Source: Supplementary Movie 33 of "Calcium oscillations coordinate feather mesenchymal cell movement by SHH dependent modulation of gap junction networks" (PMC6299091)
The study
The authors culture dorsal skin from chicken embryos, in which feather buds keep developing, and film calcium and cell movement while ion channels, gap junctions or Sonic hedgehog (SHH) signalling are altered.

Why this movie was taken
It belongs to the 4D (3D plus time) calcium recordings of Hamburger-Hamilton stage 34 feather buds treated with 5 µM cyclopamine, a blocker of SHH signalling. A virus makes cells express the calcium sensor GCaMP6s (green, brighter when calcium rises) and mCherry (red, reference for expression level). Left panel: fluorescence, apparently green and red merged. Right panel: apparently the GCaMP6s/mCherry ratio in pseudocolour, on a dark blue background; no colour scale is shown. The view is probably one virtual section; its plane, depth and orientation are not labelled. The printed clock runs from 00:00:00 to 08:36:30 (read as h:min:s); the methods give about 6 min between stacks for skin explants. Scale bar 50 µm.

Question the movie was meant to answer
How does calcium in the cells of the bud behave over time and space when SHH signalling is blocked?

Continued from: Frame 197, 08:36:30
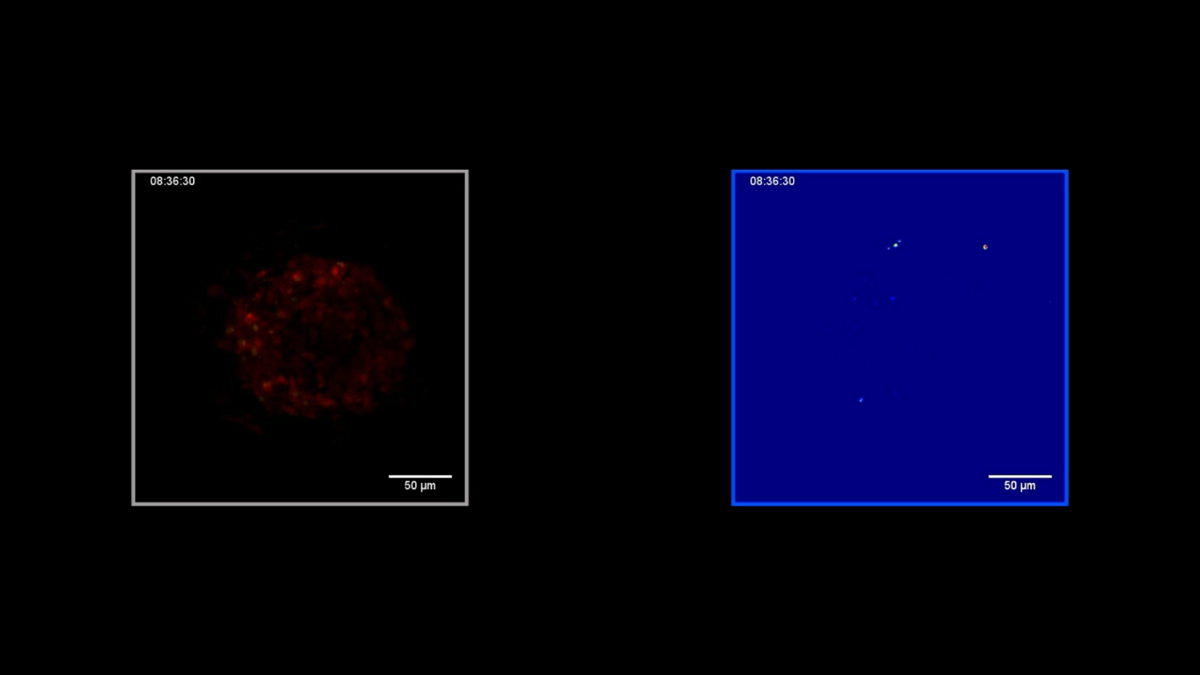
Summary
A feather bud pairs an SHH-secreting epithelium with a mesenchymal core, probably the labelled cluster here. Calcium enters its cells through channels or from stores, and pumps clear it; gap junctions could link neighbours, and connexin 43 is expressed in chick skin at these stages (PMC11161087). Cyclopamine blocks Smoothened, cutting the response to SHH, though it has other effects too (PMC12136001).

At 00:00 the ratio was near its floor almost everywhere. By 00:31 single cells had raised calcium, and at least two fell back within about one stack. From about 00:40 a compact rim cell stayed raised, with fluctuations, for about five hours. Margin bodies loaded with calcium from 01:59. Activity grew from 02:54, clustered on one flank and was strongest around 04:46–05:01, stayed scattered over many points to 06:13, and thinned after that. At 08:28 a patch about 19 by 14 µm in the interior lit up for one stack, the largest single event; 08:36 was sparse. Most signals came from round, cell-sized or smaller bodies that carry mCherry, so they are probably real calcium rises, possibly in stressed or dying cells. mCherry dimmed, especially inside the bud, so bleaching or drift could have inflated some ratios or hidden cells. The bud kept a rounded outline and widened slightly early on, without obvious elongation in this view.

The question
With SHH signalling blocked, calcium still rises, but mostly in scattered cells or cell-sized bodies: some for about one stack, others for tens of minutes or hours. The sites change over time, and most of this section stays near the floor. I saw no bud-wide pulse or travelling wave; the 08:28 patch is the only large synchronous rise, and may be one cell. The movie answers the descriptive question partly. The quiet start (00:00), sparse points (01:35, 03:50), busy flank (05:01) and sparse end (08:36) show the pattern. Stacks about 8 minutes apart miss fast waves. One section also misses other depths: side views with the same clock and matching events (Supplementary Movies 32 and 34) appear to show this bud, with many more calcium-bright spots near the top of the dome than deep inside. In an untreated bud, cultured as a skin stripe and filmed much faster (Supplementary Movie 18), a broad group of cells near the tip rises within about 13 minutes and stays raised. That contrast is suggestive, but the culture, sampling and ratio display differ, so this movie alone cannot show that losing SHH signalling caused the lack of coordination.

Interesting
Calcium rises favour the rim and one flank, especially from 03:50 to 06:13. This could reflect regional differences in excitability or health, or simply brighter sensor there. Confidence is moderate for the pattern, low for the cause. Test by mapping event rates per labelled cell through the full volume in treated and vehicle buds, with tissue orientation marked.

Brief and prolonged rises coexist. Brief ones may be signalling; long ones, often in round bodies, may be failing calcium control. One cell that surged at 04:54 lost about half its mCherry by 05:01, as a bursting cell or one leaving the section would. Confidence is moderate that durations differ, low on cause. Test with a live death or caspase reporter, membrane labelling and faster imaging.

Some neighbours rise in sequence: two sites 10 µm apart alternate at 02:54, 03:10 and 03:26, and two about 8 µm apart peak in turn at 04:22 and 04:54. The 08:28 patch may be several cells firing together. Residual coupling could do this, as could chance. Confidence is low. Test with randomised event statistics, gap-junction blockers, dye transfer and imaging every few seconds.

